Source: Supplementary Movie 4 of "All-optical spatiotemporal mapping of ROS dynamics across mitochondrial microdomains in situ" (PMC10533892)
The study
The authors use light to make reactive oxygen species (ROS) in chosen mitochondrial compartments of living cultured cells, and use a hydrogen peroxide sensor to follow where the ROS go and how mitochondria respond.

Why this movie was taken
It belongs to the single-mitochondrion spot stimulation experiments. Cells (most likely HEK293T; the caption does not say) express two proteins in the mitochondrial matrix: KillerRed, which makes superoxide under 561 nm light, and HyPer7, which reports hydrogen peroxide (brighter with 488 nm excitation when oxidised). In the standard protocol, a 1.5-3 min baseline is followed by two 5 s light pulses at one fixed spot, each followed by 8-10 min of recording. One panel is shown in a purple-to-yellow intensity scale, probably HyPer7; the channel, the spot position and the pulse times are not labelled in the frames supplied. The printed clock runs from 00:00 to 20:00 (min:s), about 5 s per frame. Scale bar 1 µm.

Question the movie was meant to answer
How do the signal, shape and arrangement of mitochondria behave over time in a cell given local pulses of matrix ROS?

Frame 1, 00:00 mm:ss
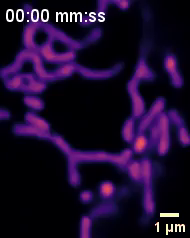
These mitochondria form a mixed population in the cell's cytoplasm: branched tubules and closed loops on one side, and short rods and small round organelles among and below them. HyPer7 fills the matrix, so each outline traces the compartment inside the inner membrane. There the respiratory chain leaks some superoxide, which superoxide dismutase converts to hydrogen peroxide and peroxiredoxins then remove. Fusion and fission continually join and divide the tubules, while motors and the cytoskeleton position them, so shape reflects a running balance.

Supplementary Movie 1 shows this cell more widely, with both channels and the light spot, which sits by the branch point of the long lower tubule. KillerRed will add a brief superoxide burst there.

At this baseline the network looks healthy: most tubules are slender, about half a micrometre wide, with continuous matrix signal and no general swelling or fragmentation. A few compact mitochondria, including one isolated sphere, are clearly brighter than the long tubules. The sphere carries about twice the tubule's KillerRed as well as nearly twice its HyPer7, so more matrix protein in the light path is likelier than greater oxidation. Apparent gaps may be real separations or tubules leaving the focal plane.

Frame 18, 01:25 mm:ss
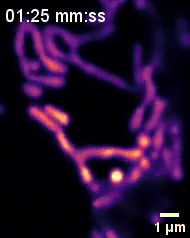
The mitochondria near the branched tubule have just been oxidised by the first light pulse. Their HyPer7 signal stayed nearly flat until 01:20, then about doubled within one 5 s step to 01:25. KillerRed probably made superoxide, which superoxide dismutase turned into peroxide that oxidised HyPer7 within seconds.

The rise is regional. The branched tubule, the rod beside it and the isolated sphere brighten strongly, the nearest arm of the upper loops less, and the long upper tubule hardly at all. Loss of KillerRed in the wider view (Supplementary Movie 1) follows the same map: about 3% remains near the spot, 4% in the separate rod, a quarter in the sphere, half at 4–5 µm and nearly all beyond 14 µm, where HyPer7 does not rise. Stray light therefore reached KillerRed inside the separate mitochondria, so peroxide need not have crossed membranes to oxidise them, though some may have.

Shape changes came earlier: the loops rearranged, and a short mitochondrion beside the branched tubule's end became round by about 00:40, by contraction or tilting. That is ordinary baseline dynamics, so rounding here cannot be blamed on the pulse. The tubules themselves remain slender and unbroken.

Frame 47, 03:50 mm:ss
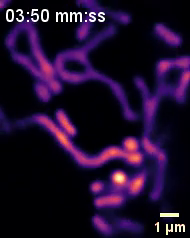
The struck mitochondria now seem to be slowly recovering while their network keeps remodelling. The long tubule and the rod beside it dim modestly over more than two minutes, far slower than they brightened. Peroxiredoxins have probably cleared most of the peroxide, and the thioredoxin system, which recycles HyPer7 in yeast (PMC8148214), is gradually reducing the sensor, though movement in depth or bleaching could contribute. The upper loops stay dimmer, so oxidation has not visibly spread through the population.

The tubule loses its side branch without visibly breaking: the arm shortens to a bright stub by 03:00, and by 03:50 the tubule is a smooth, unbranched curve. The junction probably slid to the arm's tip, drawing it into the main tubule. A faint, thin process now leads from its other end, perhaps a motor-drawn extension or contact with a neighbour.

The round mitochondrion at the tubule's tip blends with it around 03:00, then appears distinct. It kept its KillerRed while the tubule stayed almost empty of it (Supplementary Movie 1), so this was contact or overlap, without detectable matrix mixing. Nearby short forms also give way to longer tubules, so fragmentation is not sustained.

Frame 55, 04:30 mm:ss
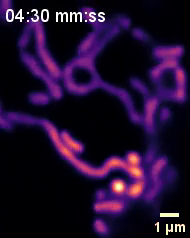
The oxidised tubule is making contacts at both ends, with no sign of a fresh oxidation burst. Its thin process becomes continuous by about 04:05, then thickens and reaches a mitochondrion at its far end, favouring the contact I suggested earlier. At the opposite tip, the gap to the short mitochondrion beside the sphere narrows, and a curved bridge of signal spans it by 04:30. This could be the start of fusion or just close apposition.

The process is dimmer than the tubule but, in Supplementary Movie 1, equally empty of KillerRed, so it belongs to the struck tubule and probably looks dim because it is thin. The far mitochondrion is rich in KillerRed right up to the meeting point. Matrix-free GFP fills its compartment within about two seconds (PMC3981180), so this is contact between separate matrices, not fusion.

Motors or cytoskeletal drift probably drive the rest: the neighbouring rod slides along the tubule mostly between 04:15 and 04:25, and the dim ring rounds up while its tail nears another tubule. The small round mitochondrion that fades at 04:30 probably left focus. The sphere stays brightest, as expected from its heavy protein load.

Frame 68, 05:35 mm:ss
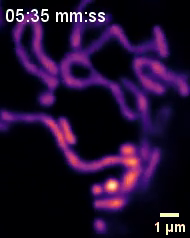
The network is linking up rather than fragmenting, including mitochondria that were barely oxidised, so this remodelling probably reflects ordinary motor- and cytoskeleton-driven dynamics. A short mitochondrion meets the upper ring's arm by about 04:55, and its thin tail links the arm to a neighbouring rod by about 05:00. The rod then swings through roughly a right angle by 05:35 while staying in touch with this thread. The boxy loop beside it opens, and by 05:25–05:35 its pieces line up as a smooth hairpin with a tail. End-to-end fusion would explain this, but so would tubules moving into focus.

At the oxidised tubule's tip, the bridge holds for over a minute and the joined mitochondrion straightens and lengthens. Both sides were already similarly bright, so matrix mixing cannot be judged. At the other end, the far mitochondrion keeps its KillerRed and the tubule's process stays empty of it (Supplementary Movie 1), so a minute of contact has joined their outlines but not their matrices.

The tubule dims slightly, consistent with continued slow sensor reduction and no second pulse. The small round mitochondrion returns beside the sphere by 05:15, supporting its earlier loss of focus.

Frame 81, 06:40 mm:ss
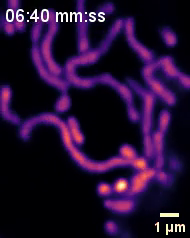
The network has shifted from linking up to letting go, in oxidised and weakly oxidised mitochondria alike, so this still looks like ordinary turnover of connections. The ring thins at its crossing from about 05:55 and opens into a hook by 06:20, with no bright burst; local fission or separation of overlapping tubules would both fit. The upper arm also parts at its apex. Its outer piece loses the rod it had reached and meets the hairpin instead, so that contact was transient.

The oxidised tubule stays continuous with its far neighbour until about 06:30, then separates by 06:40 and its freed end curls, perhaps releasing tension. The dim process leaves with the tubule and the neighbour keeps its KillerRed (Supplementary Movie 1), so a contact of more than two minutes ended without detectable matrix exchange. At the opposite tip, the bridged mitochondrion turns toward two parallel tubules and a notch appears, so that attachment is loosening too.

No abrupt regional brightening accompanies these changes, giving no evidence of a second pulse. The weakly oxidised tubules near the hairpin do brighten slightly while their KillerRed holds steady, perhaps slow oxidation or a change in which mitochondria lie in focus.

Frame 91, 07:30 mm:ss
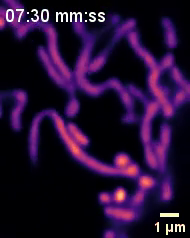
The network is exchanging partners, and one tubule probably divides. In the parallel pair of weakly oxidised tubules, the outer one already had a thin, dim point at 06:40. It parts near there between 07:05 and 07:15, leaving a free end, as Drp1-driven fission would, though tilting out of focus is possible. In the hairpin, a neighbouring tubule swings into line with the bend while the old arm becomes a stub on a faint thread. Fusion plus detachment would explain this, as would overlap.

The oxidised tubule's freed end does not stay curled: it lengthens to about 2.5 µm and straightens as a thin process. Released tension alone would not explain that, so motor pulling or sliding is likelier.

At its other tip, the bridged mitochondrion separates by 06:50, then condenses into a bright, rounded head with a dimming tail. Its matrix may be shifting into the head, or the tail leaving focus. Without regional brightening, neither change points to a new peroxide burst.

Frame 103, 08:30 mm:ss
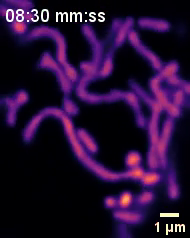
The oxidised tubule is retracting its process and evening out its matrix. The faint tip reaches slightly farther by 07:40–07:50, then pulls back rapidly by 08:00 and thickens, ending nearly as wide as the rest of the tubule, while the bright middle dims. Loss of motor pulling followed by membrane recoil would fit. The evening-out supports one shared matrix, the process having looked dim because it was thin, though slow sensor reduction may add to the dimming.

At the other tip, the bright head splits from its tail by about 08:10 and rejoins the tubule's cluster, so fission is likelier than the tail simply leaving focus.

Among weakly oxidised mitochondria, the teardrop on its thread nears the oxidised tubule's bend without brightening, so no peroxide or matrix transfer is evident. The outer parallel tubule's free end flares abruptly by 08:30, perhaps by folding or flattening. The hairpin's new arm kinks away, weakening the fusion reading. There is still no sign of a second pulse.

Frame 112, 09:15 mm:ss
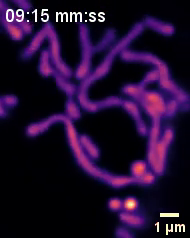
The weakly oxidised network is exchanging partners again, building one longer tubule while probably releasing another. The diagonal tubule's end spreads into a small triangle at the hairpin's bend by 09:00, then blends into it by 09:10; its other end lines up with a short rod. End-to-end fusion probably explains this smooth path, though overlap remains possible. The tubule that had seemed to feed the bend now ends beside it in a bulb, as fission or uncrossing would leave it.

At the oxidised tubule's tip, the head lines up but stays bright until 09:05, then falls toward the tubule's level by 09:20. Its KillerRed, about four times the tubule's, drops nearly to the tubule's level within 5 s at 09:05–09:10 (Supplementary Movie 1). Fusion with matrix mixing would fit; so would the head leaving focus, since the much larger tubule shows no measurable gain. The opposite process swells at its end behind a thin neck, so its matrix signal is uneven again.

The sphere rounds up and brightens slightly, and crowded tubules form a brighter mass, but without regional brightening compaction or overlap is likelier than a second pulse.

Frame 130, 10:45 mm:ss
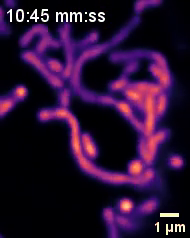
A second burst of oxidation has reached the mitochondria. Signal changes little until 10:40, then in one 5 s step to 10:45, where Supplementary Movie 1 marks the second pulse, the struck tubule, its neighbouring rod, the crowded cluster and the mitochondria beyond the tubule's free process all brighten. The rise near the spot is smaller than the first, about 1.3–1.4-fold instead of twofold. The long upper tubule and the ring-side tubules rise much less, arguing against a simple brightness or focus change.

The cluster loses about half its KillerRed, so scattered light again activated the protein inside separate mitochondria. The struck tubule had only about 5% of its KillerRed left, yet responds most. That remnant may suffice, or peroxide from its neighbours may have entered; these data cannot separate the two.

The tubule's process had already hooked by 09:30 and straightened by 10:30, so that bending preceded the burst. The teardrop and its thread likewise thickened into a curved tubule before the burst, and end as a straight rod of about 2.5 µm. The long tubule keeps its smooth bend, modestly supporting fusion there. No fragmentation accompanies the rise, though only seconds have passed.

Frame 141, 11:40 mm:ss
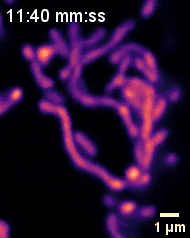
The mitochondria hold most of the second oxidation while their contacts loosen, without general fragmentation. The struck tubule stays bright, but its neighbouring rod is back to its pre-pulse level by about 11:20. Sensor reduction in a separate matrix could explain this, but the rod faded much more slowly after the first pulse, so leaving focus is a strong alternative.

The struck tubule straightens, as if pulled, and its junction beside the round mitochondrion thins from about 11:05, leaving a bright bulb and a faint bridge by 11:40. That could be early fission or a stretched contact. The long tubule separates from the short rod at its far end, weakening the earlier suggestion of fusion there, and its other end frees itself from the cluster.

Among the weakly oxidised mitochondria, the hook's inner tip brightens by 11:20. By 11:30 it and the small oval beside it give way to one bright body as the hook collapses. KillerRed brightens there in step with HyPer7 (Supplementary Movie 1), and oxidation would not raise it, so packing of mitochondria, by compaction, fusion or overlap, explains this better than another pulse. The diagonal rod develops a narrow neck behind its head, but has not clearly divided.

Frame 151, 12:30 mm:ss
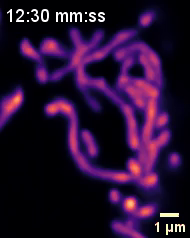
The mitochondria keep remodelling after the second oxidation without fragmenting. The struck tubule regains its link at the round mitochondrion: its bulb closes the gap by 12:05 and forms a smooth path by 12:30, so the earlier thinning was probably a stretched contact rather than early fission. The round mitochondrion still holds several times the tubule's KillerRed (Supplementary Movie 1), so these two have not shared a matrix. The tubule's opposite end first straightens, then bends into a hook between 12:05 and 12:20. The faint body beside that end disappears as the hook forms, perhaps by merging with it or leaving focus.

The long, weakly oxidised tubule seems to put out a spur at its bend from about 12:05, and by 12:30 the main tubule has shifted away, leaving a faint limb roughly a micrometre long. The spur has more KillerRed per HyPer7 than the tubule, so it is more likely another mitochondrion that had lain along the bend than a new branch. Nearby, a slender tubule extends toward the necked rod, nearly touching it by 12:30, while the neck persists without clear division.

The compact body formed from the collapsed hook dims and flattens by 12:30, supporting compaction or overlap over local oxidation. The struck tubule stays bright, so sensor reduction remains slow.

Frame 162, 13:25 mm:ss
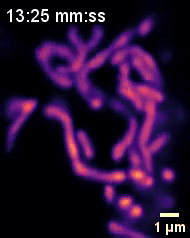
The weakly oxidised network is changing partners again, and its long tubule seems to come apart as two mitochondria that lay together at its bend separate. The stretch beyond the spur fades between 12:40 and 13:00 while the spur thickens and gains a bright, rounded end. By 13:25 the lower part is a free rod about 2 µm long, with a faint fragment in the gap. The spur has about twice the fading stretch's KillerRed per HyPer7 (Supplementary Movie 1), which argues against matrix flowing from that stretch into it. The spur more likely rose into focus while the middle of the long tubule left it, though fission there is possible.

The necked rod does not divide: its neck fills out by 12:50, so the narrowing was reversible. It touches the slender tubule, slips past it by 13:05, and its other end then meets the unfolding round mitochondrion to form an open loop by 13:25. Fusion or overlap could explain that join.

The struck tubule's hook relaxes and its tip dims, while a gap reappears at the opposite end, so that link remains unstable. The sphere dims too, consistent with slow sensor reduction, though focus could contribute. A bright neighbour extends a pointed tip toward the hook without visible contact.

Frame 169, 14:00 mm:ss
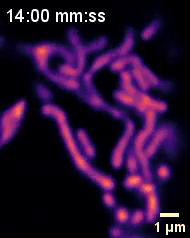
The long, weakly oxidised tubule regains a continuous outline. Between 13:40 and 13:50 the faint fragment links the spur's end to the freed rod, and the spur's bright tip dims. The tubule's middle section most likely left focus and returned, so the earlier gap was probably not fission. The spur had looked like a separate mitochondrion, so the restored path may be end contact or overlap.

At the cluster beside the struck tubule's tip, a compact body appears at 13:30, is brightest at 13:35 and lies as a tubule nearly 2 µm long by 13:40. A mitochondrion tilting up from depth would explain this better than growth or a new pulse, since its neighbours do not brighten. It touches the cluster, but fusion is unproven.

The struck tubule then straightens, and by 14:00 its tip has swung away from the cluster toward a short mitochondrion, widening the gap. A faint body reappears beside its other end, favouring earlier focus loss over merging. The pointed neighbour pulls back and broadens into a leaf shape, and a rod separates from the upper diagonal tubule at an already thin point, suggesting fission or a broken contact.

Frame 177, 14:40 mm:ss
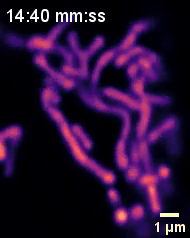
The struck tubule remodels its free end without any new oxidation burst. Its hook straightens between 14:05 and 14:15, swinging the tip against the faint body, which sharpens as if rising into focus. A narrow loop forms there by 14:20–14:25, its outer limb runs smoothly into the tubule by 14:35, and the loop closes into a rounded head by 14:40. Fusion with that body would explain this, but so would the tip folding or overlapping. At the other end the gap persists.

In the weakly oxidised upper loop, the bright corner puts out a process by 14:15, stretches sideways, then parts from the lower arm by 14:40. Pulling followed by fission, or by loss of a mere contact, would fit.

The rod that left the diagonal tubule rejoins its line by about 14:25, weakening my fission reading. The leaf-shaped neighbour resolves into a bent tubule, so it was probably folded rather than broadened. The long tubule's smooth, continuous path supports earlier focus loss.

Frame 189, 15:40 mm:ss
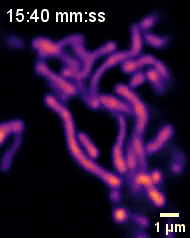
The upper loop gains a connection while several other mitochondria let go. The process from its bright corner swings over and meets the tip of the Y-shaped tubule's left arm by 15:10, and the arch stays continuous through 15:40. End-to-end fusion probably explains this, though a stable contact would look similar.

The struck tubule's rounded head opens by 15:10–15:20, leaving a plain tip, while the faint body stays near the neighbouring rod's end. This weakens my fusion reading at 14:40: overlap or brief contact is likelier.

The long, weakly oxidised tubule parts again near its previous gap, leaving a tapering lower rod and a bright-tipped upper piece by 15:20. Fission is possible, but another focus loss fits too. The vertical tubule beside it detaches from the ring cluster, and its upper end curves away over the diagonal rod.

In the lower cluster, a small body brightens beside the bright rod at 15:20 and is gone by 15:40. Because this is so local, overlap or movement in depth is likelier than fresh oxidation.

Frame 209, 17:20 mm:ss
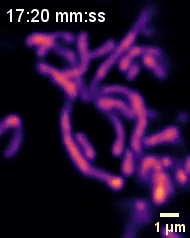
The network looks stretched: mitochondria lengthen, straighten and exchange contacts, with no regional brightening to suggest another oxidation burst. The upper loop's arch stretches thin, then parts from the Y-shaped tubule between 16:45 and 17:05. This favours a temporary contact over the stable fusion I suggested, though fission remains possible. Between those times the long arched tubule also loses its kink and becomes a straight diagonal, fast enough to suggest motor pulling.

The struck tubule's free end draws out after 16:45 and reaches the rod above by 17:20 as a faint, smooth neck. The rod keeps its KillerRed while the tubule stays nearly empty of it (Supplementary Movie 1), so their matrices are still separate and this is contact, not completed fusion. The tubule's middle brightens briefly around 16:45 as that end dims, perhaps matrix redistribution or a depth change.

The sphere moves away from its other tip, dimming and blurring by 17:05, too abruptly for the slow sensor reduction seen so far, so focus loss is likelier. In the lower cluster, bright bodies line up as a hook by 16:15, then crowd into a compact mass, through overlap or folding.

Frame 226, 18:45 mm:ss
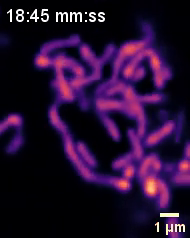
The network slackens, without regional brightening that would suggest a new peroxide burst. The straight diagonal tubule bows from about 17:50 and ends as a bent arch, as would follow if motors let go or a tether shifted. The struck tubule dims slightly, consistent with slow sensor reduction.

Its neck to the rod above thickens by 17:50 and holds past 18:30, yet the rod remains rich in KillerRed and the tubule almost empty of it (Supplementary Movie 1). The two are thus tethered or held at an incomplete fusion step, without detectable matrix exchange. By 18:45 the rod swings steeply to meet the bright-corner tubule, closing a small loop, while the struck tubule's upper end kinks outward and the neck thins. The coupled movement suggests a mechanical link between separate matrices.

At the other tip, a short mitochondrion gives way by 17:50 to a round body and a small rod, through fission or tilting; the round body then nearly touches the struck tubule. In the lower cluster, the compact mass unfolds into a hook, a very bright round body and a curved tail. Such local brightness favours compaction or end-on viewing over fresh oxidation.

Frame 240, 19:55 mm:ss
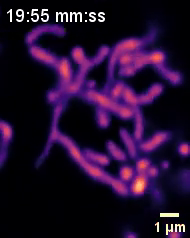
The struck tubule has now fused with the network above and forms a three-way junction. Its link to the rod above refills between 18:55 and 19:20. KillerRed from above then appears in the upper stem at 19:30 and along the lower tubule by 19:35–19:40, rising about threefold (Supplementary Movie 1), while the separate rod beside it stays empty. After about two minutes of contact without exchange, the matrices have therefore mixed within about 15 s. The link later thins, yet holds.

A spur appears at the outward kink by 19:10–19:15 and grows into a process about 2 µm long by 19:45, then stops lengthening. A motor drawing membrane along a microtubule would explain this speed and thinness.

Above, the small loop opens by 19:30, so its closure was probably only a contact. The bright-corner tubule lengthens and meets the slender arm, forming a hook. In the lower cluster, the curved tail detaches and fades, probably leaving focus, while the hook resolves by 19:55 into small round bodies. Fission or end-on tilting could explain this.

About nine minutes after the second rise, the struck tubule remains slender and unbroken; rounding is local, without fresh regional oxidation.

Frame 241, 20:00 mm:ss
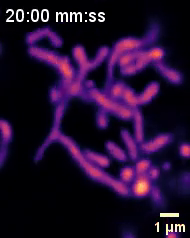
The mitochondria end the recording still moving but with their layout largely unchanged; five seconds is enough for bending, not for a network response. The slender arm of the hook folds from a smooth curve into a sharp angle, and the signal dims where it meets the bright-corner tubule. The arm is probably being pushed or pulled about that point, so the join looks more like a flexible contact than secure fusion, although depth could also dim it. The left arm of the Y-shaped tubule changes from a bright, rounded head to a longer, more even rod, probably by tilting into the focal plane.

The struck tubule keeps its three-way junction and its link above, and the KillerRed it gained stays in it, while the new process swings slightly outward without growing. In the lower cluster, the faint tail becomes clearer, supporting the earlier focus loss, and the brightest body rounds up.

No regional brightening appears. Across the movie, two pulses each caused a regional HyPer7 oxidation, followed by continued remodelling, not sustained fragmentation. The unstimulated cell of Supplementary Movie 2 also remodels throughout, so one stimulated cell cannot show how far the pulses altered that remodelling.

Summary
Mitochondria balance fusion, fission and transport while antioxidant enzymes remove superoxide and peroxide. Here a mixed network of tubules, loops and round organelles remodelled throughout. Two light pulses, marked in the wider view of this cell (Supplementary Movie 1), each raised HyPer7 within one 5 s step, by 01:25 (about twofold near the spot) and 10:45 (about 1.3–1.4-fold). Both rises were strongest around the struck tubule and its separate neighbours; the upper network responded less. The tubule's signal then declined over minutes, as slow reduction of the sensor would explain, although focus and bleaching may contribute.

Remodelling continued throughout. The struck tubule lost a side branch by 03:50, touched neighbours at both ends from about 04:05–04:30 until 06:30–06:50, then extended a process and retracted it by 08:30. It touched the rod above by 17:20, but KillerRed entered from there only at 19:30–19:40, showing fusion with matrix mixing. At 20:00 it was a slender, unbroken three-way junction, so neither pulse led to sustained fragmentation there.

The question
The movie answers this partly. HyPer7 rises quickly and regionally, then falls slowly. Separate mitochondria respond, but their own KillerRed bleached with distance from the spot, so stray light explains most of their oxidation without peroxide crossing membranes. At the second pulse the struck tubule responded most with only about 5% of its KillerRed left, so some peroxide may have come from neighbours.

The movie's title describes transient hyperfusion of oxidised mitochondria. Outlines do link up: mean connected length in this cell rose from about 3.2 µm before the first pulse to 3.8 µm at 07:00–10:40, then eased to 3.5 µm, while the less illuminated cell beside it and an unstimulated cell (Supplementary Movie 2) showed no such rise. These lengths include overlaps, and the struck tubule gained no measurable KillerRed from its touching neighbours before the second pulse. Contact is therefore better supported than matrix fusion there, until the clear fusion at 19:30. One cell per condition and a single focal plane prevent a firm causal answer.

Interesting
Contact can last minutes without matrix exchange. The bleached tubule touched a KillerRed-rich neighbour for more than two minutes (04:05–06:30) and stayed empty, yet filled within about 15 s at 19:30. Such partners might still share membrane or potential: pH flashes cross between touching mitochondria without matrix mixing (PMC3981180). I am confident of the exchange pattern, less so of the mechanism; labelling the outer membrane, matrix and potential together would test it.

The struck tubule grew a process about 2 µm long between 19:10 and 19:45, during the fusion. KIF5B draws out such tubules in other cells (PMC7478960). I am confident of the growth, less so of the motor; labelling microtubules, then depolymerising them or depleting KIF5B, would test it.

Small round mitochondria are often brightest. At 00:00 the sphere had about twice the tubule's KillerRed as well as nearly twice its HyPer7, so protein load or end-on viewing is likelier than oxidation. Ratiometric HyPer7 in three dimensions, with a peroxide-insensitive sensor, would confirm this.

